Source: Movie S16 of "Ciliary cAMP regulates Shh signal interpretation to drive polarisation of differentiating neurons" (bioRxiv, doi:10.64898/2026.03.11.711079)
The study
The authors electroporate chick embryo spinal cords in ovo, culture slices of the trunk region ex vivo, and film differentiating neurons live to study primary cilium signalling, the actin cytoskeleton and the axon. Neurogenin-2 is co-electroporated to promote neuronal differentiation.

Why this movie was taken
It is part of the basic description of actin in untreated neurons, at higher resolution than the paper's other timelapses. It shows a cell at the axon extension stage. Magenta is F-Tractin-mKate2, a probe for filamentous actin; green is GFP-GPI, a membrane marker; overlap looks white. Imaging is by lattice structured illumination microscopy (Elyra 7, 40x water objective, SIM2 processing), with images acquired every 2 min over 4 h. The printed clock runs from 0:00 to 4:00, read as h:mm. The grey box in the main view marks the region enlarged in the inset at top right. No scale bar is visible in the frames supplied.

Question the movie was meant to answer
Where is filamentous actin found along the axon over time, and how does its distribution relate to the shape of the membrane there?

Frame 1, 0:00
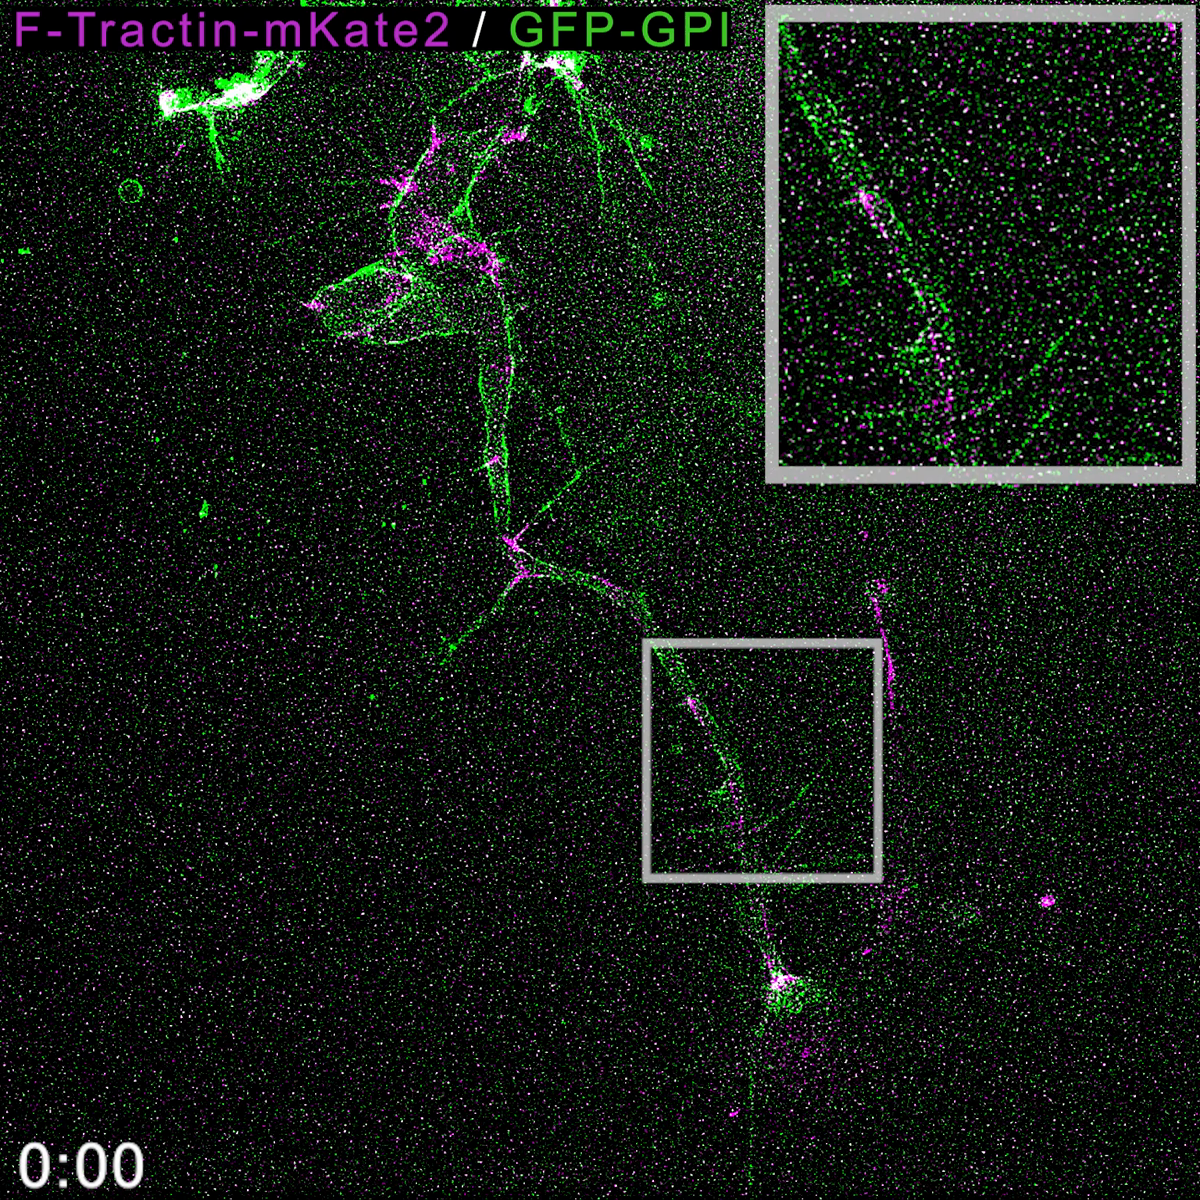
A newborn spinal cord neuron, pushed toward differentiation by Neurogenin-2, is building its axon. GFP-GPI, anchored in the outer leaflet of the plasma membrane, outlines the cell, while F-Tractin-mKate2 binds filamentous actin and reports where filaments are concentrated. In growing axons generally, microtubules support the shaft and carry cargo, while actin polymerisation drives filopodia and lamellipodia at the growth cone. Axon shafts also carry a cortical actin lattice, and in sensory axons transient actin patches are platforms from which filopodia emerge [PMC8899016]. This movie asks whether actin along the shaft is uniform or patchy, whether it moves, and whether the membrane changes shape where it gathers.

The neuron is already polarised: a long, bent axon runs from the cell body region to a small membrane expansion, probably the growth cone, with strong F-Tractin at its base. Two bodies meet at the axon's origin, an angular one packed with F-Tractin and a rounded, membrane-lined one with little; this frame cannot tell which of them owns the axon. Along the axon, F-Tractin forms a discrete patch across the proximal shaft and concentrates at the bend where thin side processes leave. In the enlarged segment, a short actin-rich stretch sits on an otherwise weakly labelled shaft, and fine membrane protrusions, probably filopodia, lie further distally. One frame cannot tell whether these accumulations are stationary, travelling or transient.

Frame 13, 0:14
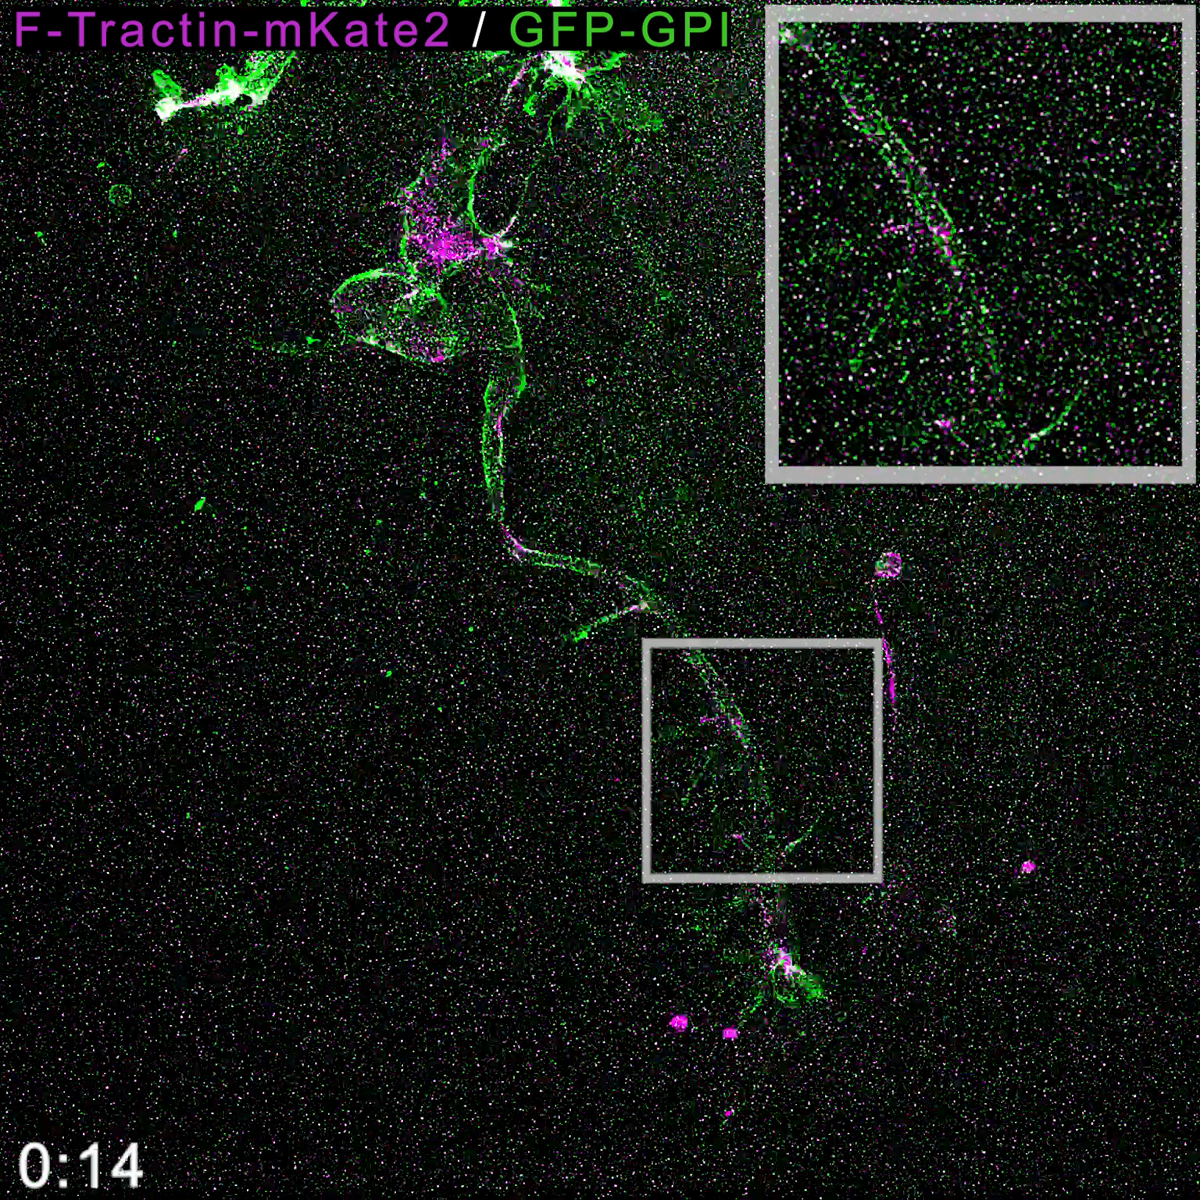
The axon shaft is replacing its side processes while the growth cone makes little net advance. Both thin processes at the proximal bend are lost: one fades within about 6 minutes, and the other shortens steadily until it has gone by 0:12. The shaft there changes from a forked corner to a smooth curve, as if a lateral pull had been released. F-Tractin remains at the bend, so an actin accumulation can outlast the protrusions beside it. Meanwhile, a new process emerges at the next bend and lengthens, with actin at its base. In the enlarged segment, actin gathers at a short side projection from about 0:06, consistent with local polymerisation driving protrusion.

Closer to the cell body, the shaft bulges and then narrows from about 0:06, with F-Tractin along the indented membrane. Actomyosin contraction could produce this, but myosin is not labelled, and bending of the shaft could also contribute. Shaft actin thus accompanies both protrusion and narrowing.

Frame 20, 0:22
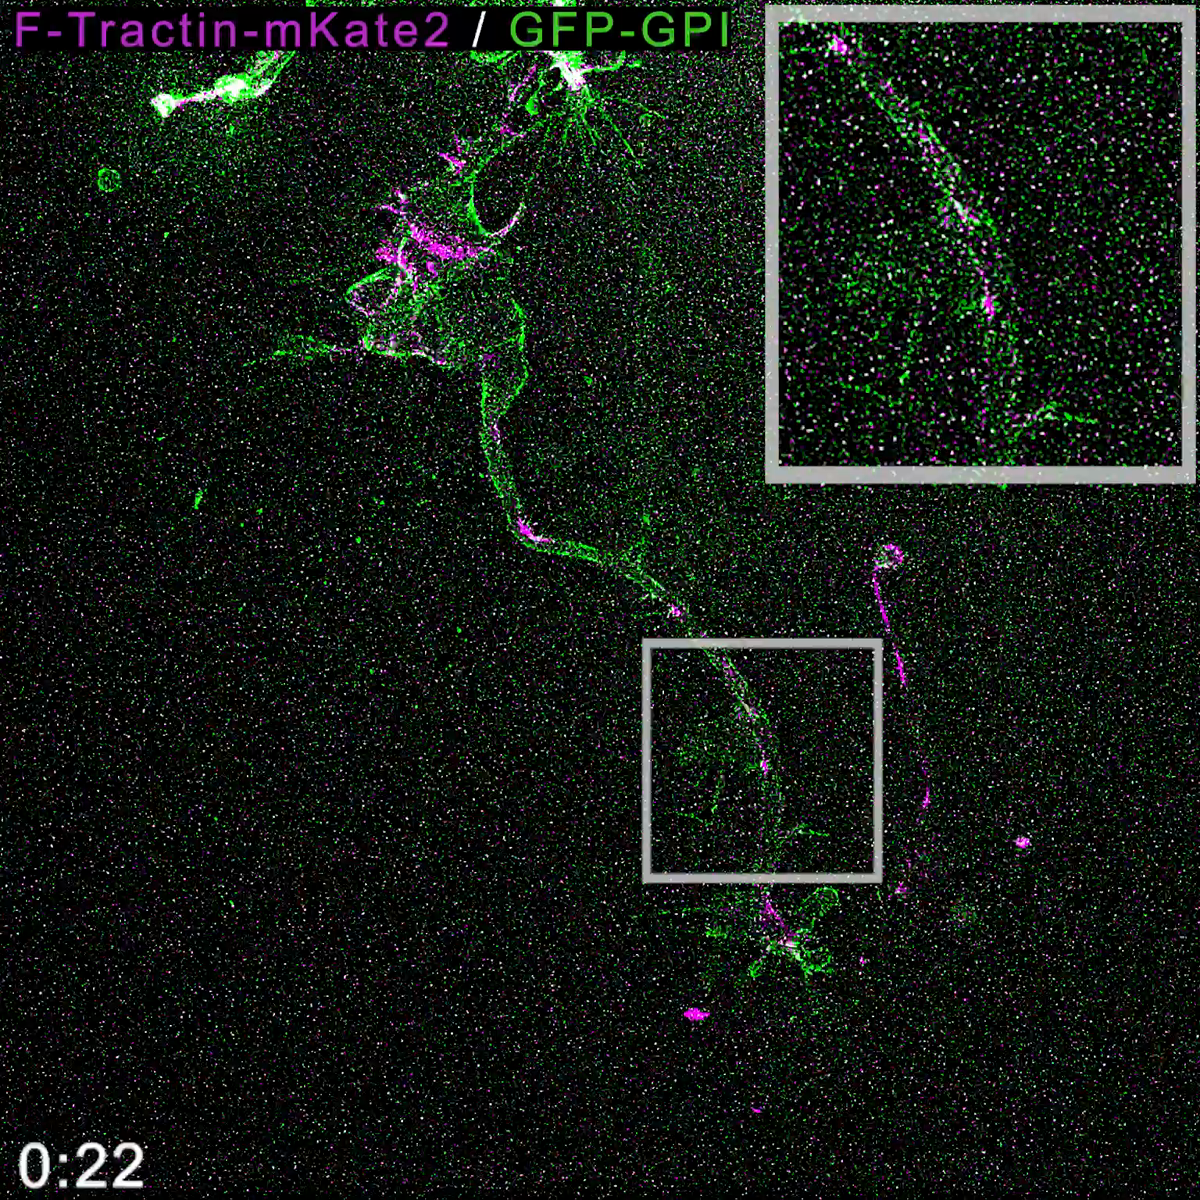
One actin patch on the shaft now appears mobile, shifting toward the growth cone. The side process at the second bend thins and is gone by 0:22, while the F-Tractin patch at its base separates from it and lies further distally. Anterograde actin waves, known in other neurons, could explain this, although the shaft also swings sideways and may carry the patch with it.

In the enlarged segment, by contrast, F-Tractin gathers on the shaft where the side projection stood, and the membrane flares there around 0:20, then smooths by 0:22. This patch swings with the shaft but gains little distance along it. A separate patch is present further distally at 0:22, with no intermediate position seen two minutes earlier, so new local assembly explains it at least as well as travel. The actin at the proximal bend also stays put.

Near the axon's origin, the rounded body draws in its outer lobe as F-Tractin lines the border there, resembling bleb retraction by cortical contraction, though myosin is unlabelled; the body itself remains. The growth cone spreads new membrane lobes without advancing, while F-Tractin extends back along its neck: it is remodelling, perhaps exploring, rather than elongating the axon.

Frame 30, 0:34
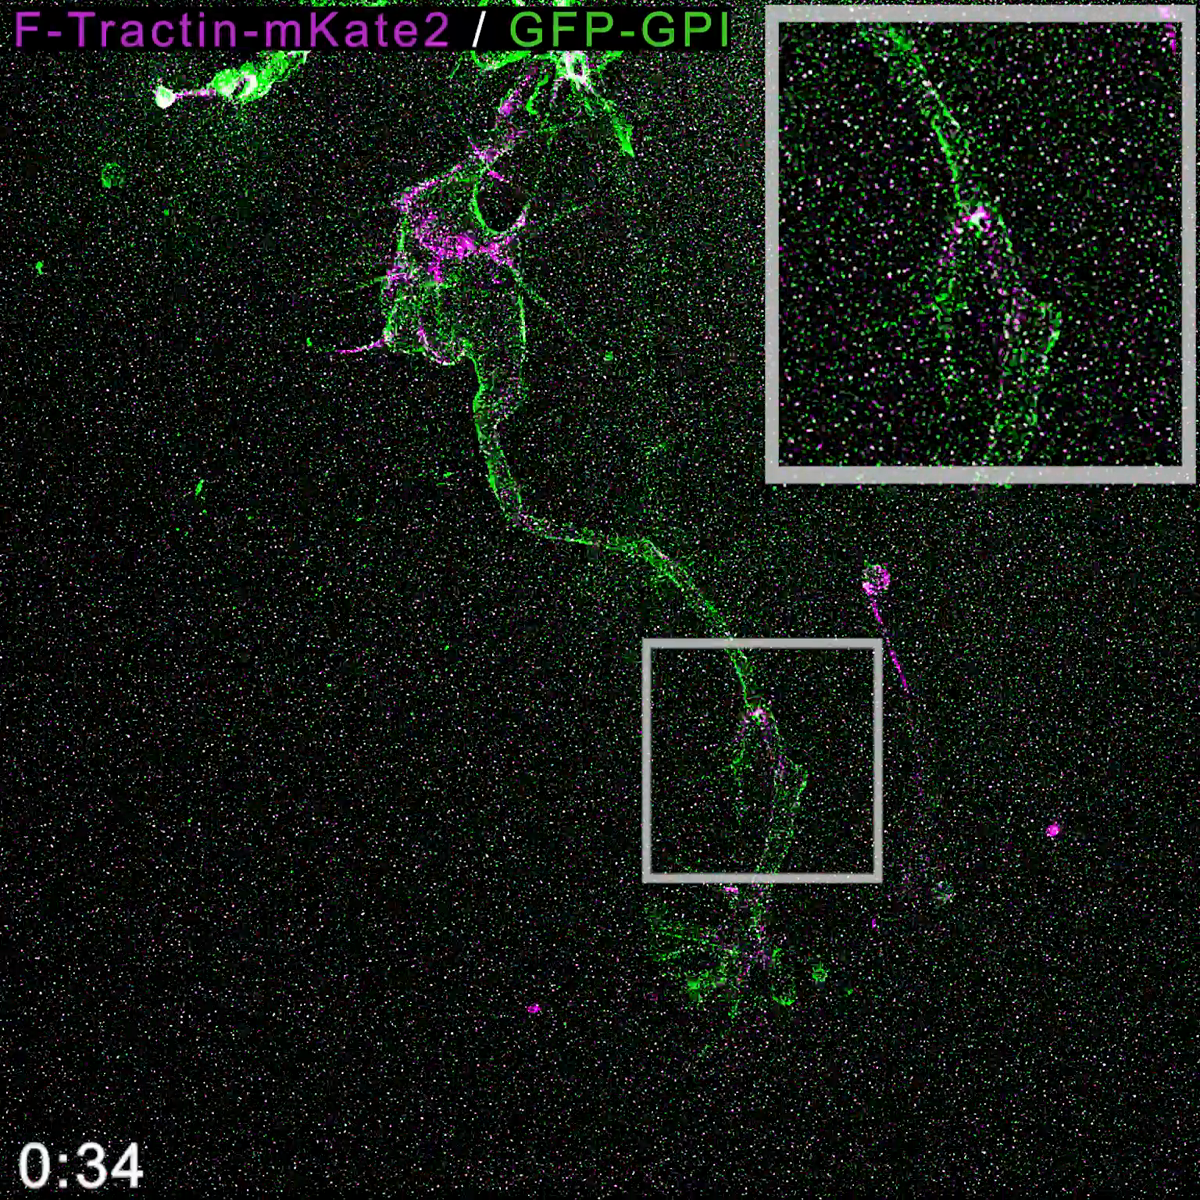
The axon is now remodelling its mid-shaft around a nearly stationary actin focus. In the enlarged segment, the upper F-Tractin patch brightens at 0:24, weakens by 0:28 and is strong again at 0:32, while faint membrane beside it resolves into thin processes. By 0:34 these converge on the patch, forming a fork. Repeated local actin assembly probably supports this protrusion, although whether it becomes a stable branch is unknown. The shaft narrows just above the focus and flares on the opposite side below it, so pulling by the side process or actomyosin contraction may also be reshaping it.

The lower patch fades without clear distal progress, which weakens the earlier idea of steadily travelling waves. The proximal-bend accumulation, persistent until now, also fades from about 0:30 while the bend remains: actin is not needed continuously at that density to hold the curve.

The growth cone extends a broader fan of filopodia while F-Tractin at its neck becomes weaker, still with little net advance.

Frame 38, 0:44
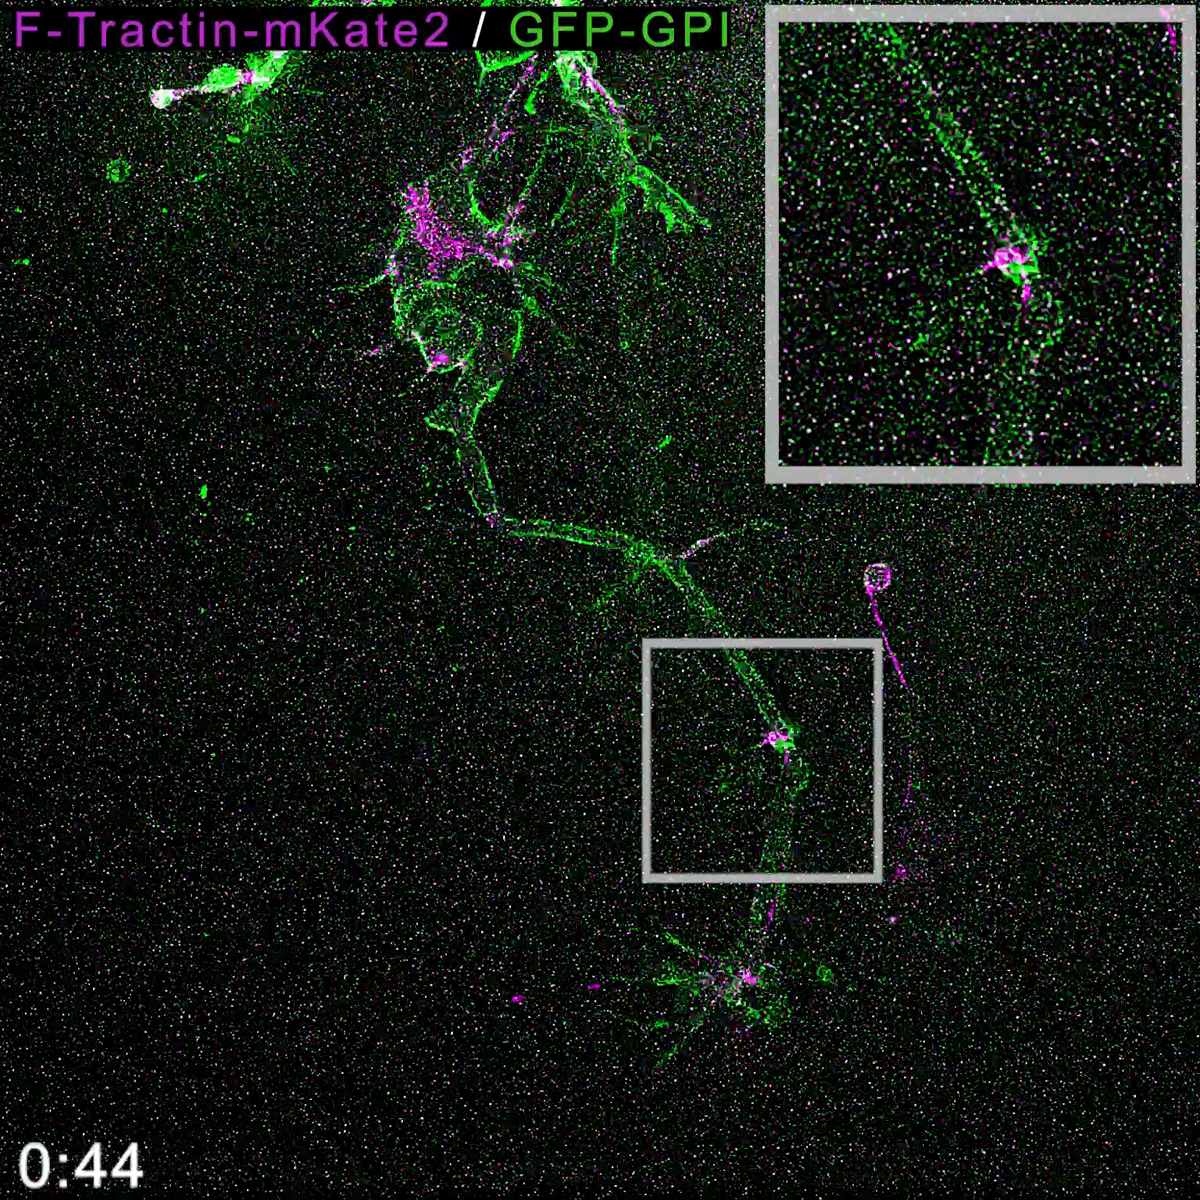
The axon withdraws the side process at its mid-shaft actin focus and starts another at the second bend. In the enlarged segment, the process sprouts a cross-branch by 0:38. From 0:40 it shortens as F-Tractin spreads into its base, forming a dense wedge at 0:42. By 0:44 little of the process remains, and actin and bunched membrane form a compact knot on the shaft. The earlier fork was therefore a transient protrusion, and dense actin can accompany retraction as well as outgrowth. Contraction of the actin network probably helps reel membrane in, but disassembly at the tip could also shorten the process. The focus ends slightly more distal, though the shaft shifts with it, so this is weak evidence for a travelling wave.

At the second bend, a process appears by 0:36 and lengthens through 0:44, with F-Tractin in its proximal part. The shaft beyond straightens and the bend sharpens, consistent with changing tension. The growth cone regains central F-Tractin from about 0:40, still without clear advance.

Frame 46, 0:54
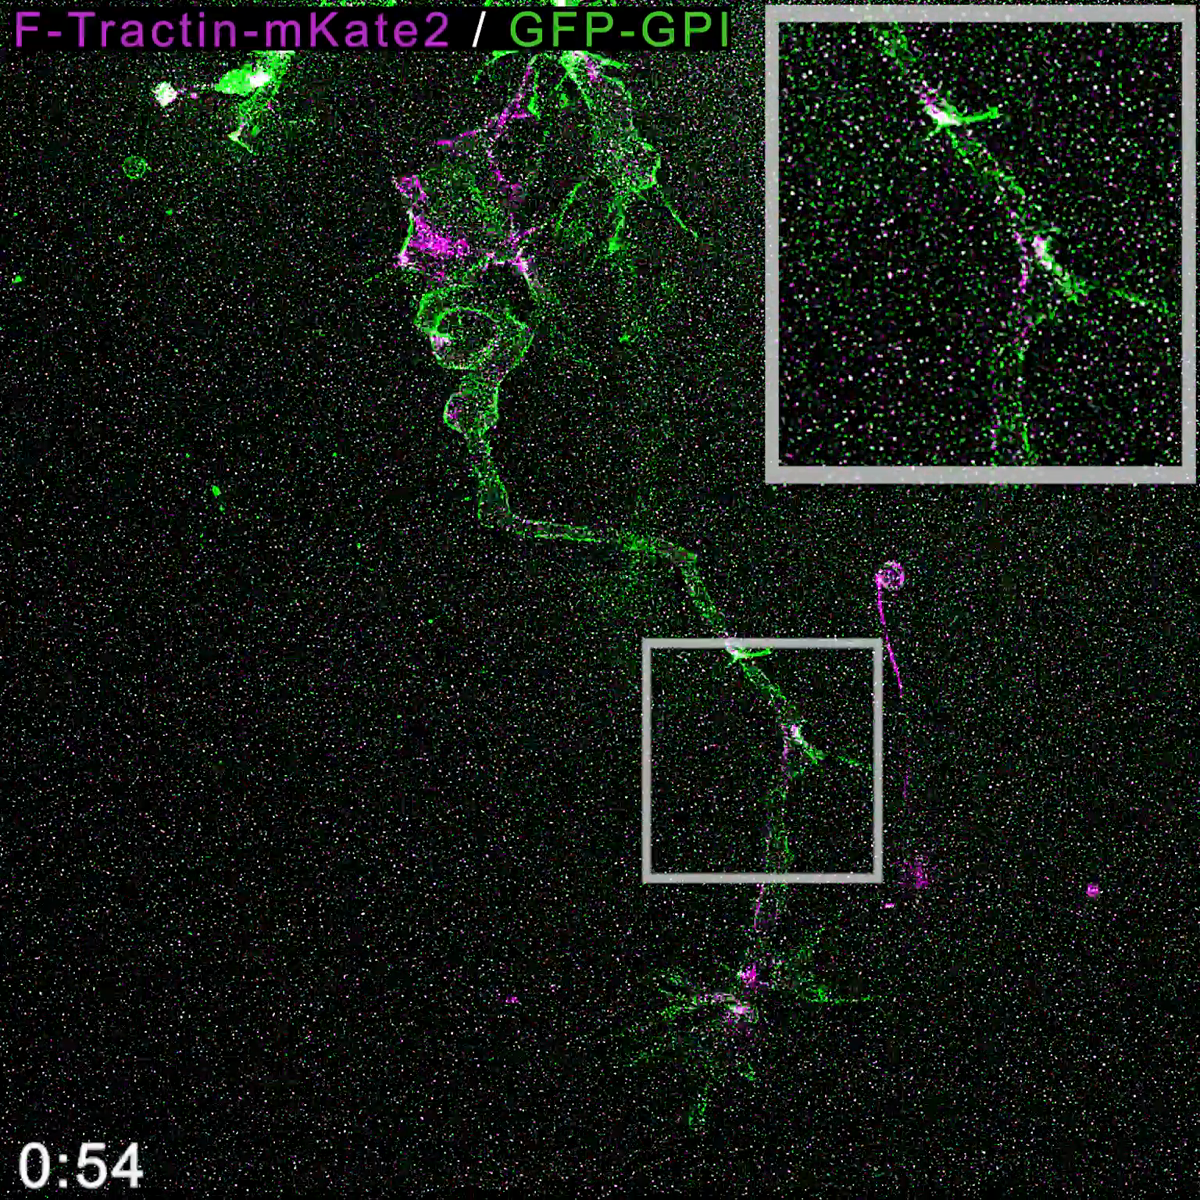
The axon switches its mid-shaft actin focus to protrusion on the opposite side and opens a second site nearer the cell body. By 0:48 the knot sends out short, membrane-rich projections there, while a thin process is again visible on the original side, so the earlier withdrawal was incomplete or followed by regrowth. That process fades by 0:52. By 0:54 the focus has drawn out into the base of the new projection, with a thin filament reaching beyond. One focus can thus serve successive protrusions, probably through renewed local polymerisation.

The second-bend process shortens to an actin-rich stub by 0:48–0:50 and is then lost. A new F-Tractin patch with a side projection appears further along the shaft at 0:52, while weak actin still lingers at the bend. This favours local assembly over a travelling wave, though rapid transport between frames remains possible.

The shaft narrows around the mid-shaft focus, consistent with local contraction or tension. The growth cone regains strong central F-Tractin and extends filopodia further distally, perhaps beginning a modest advance.

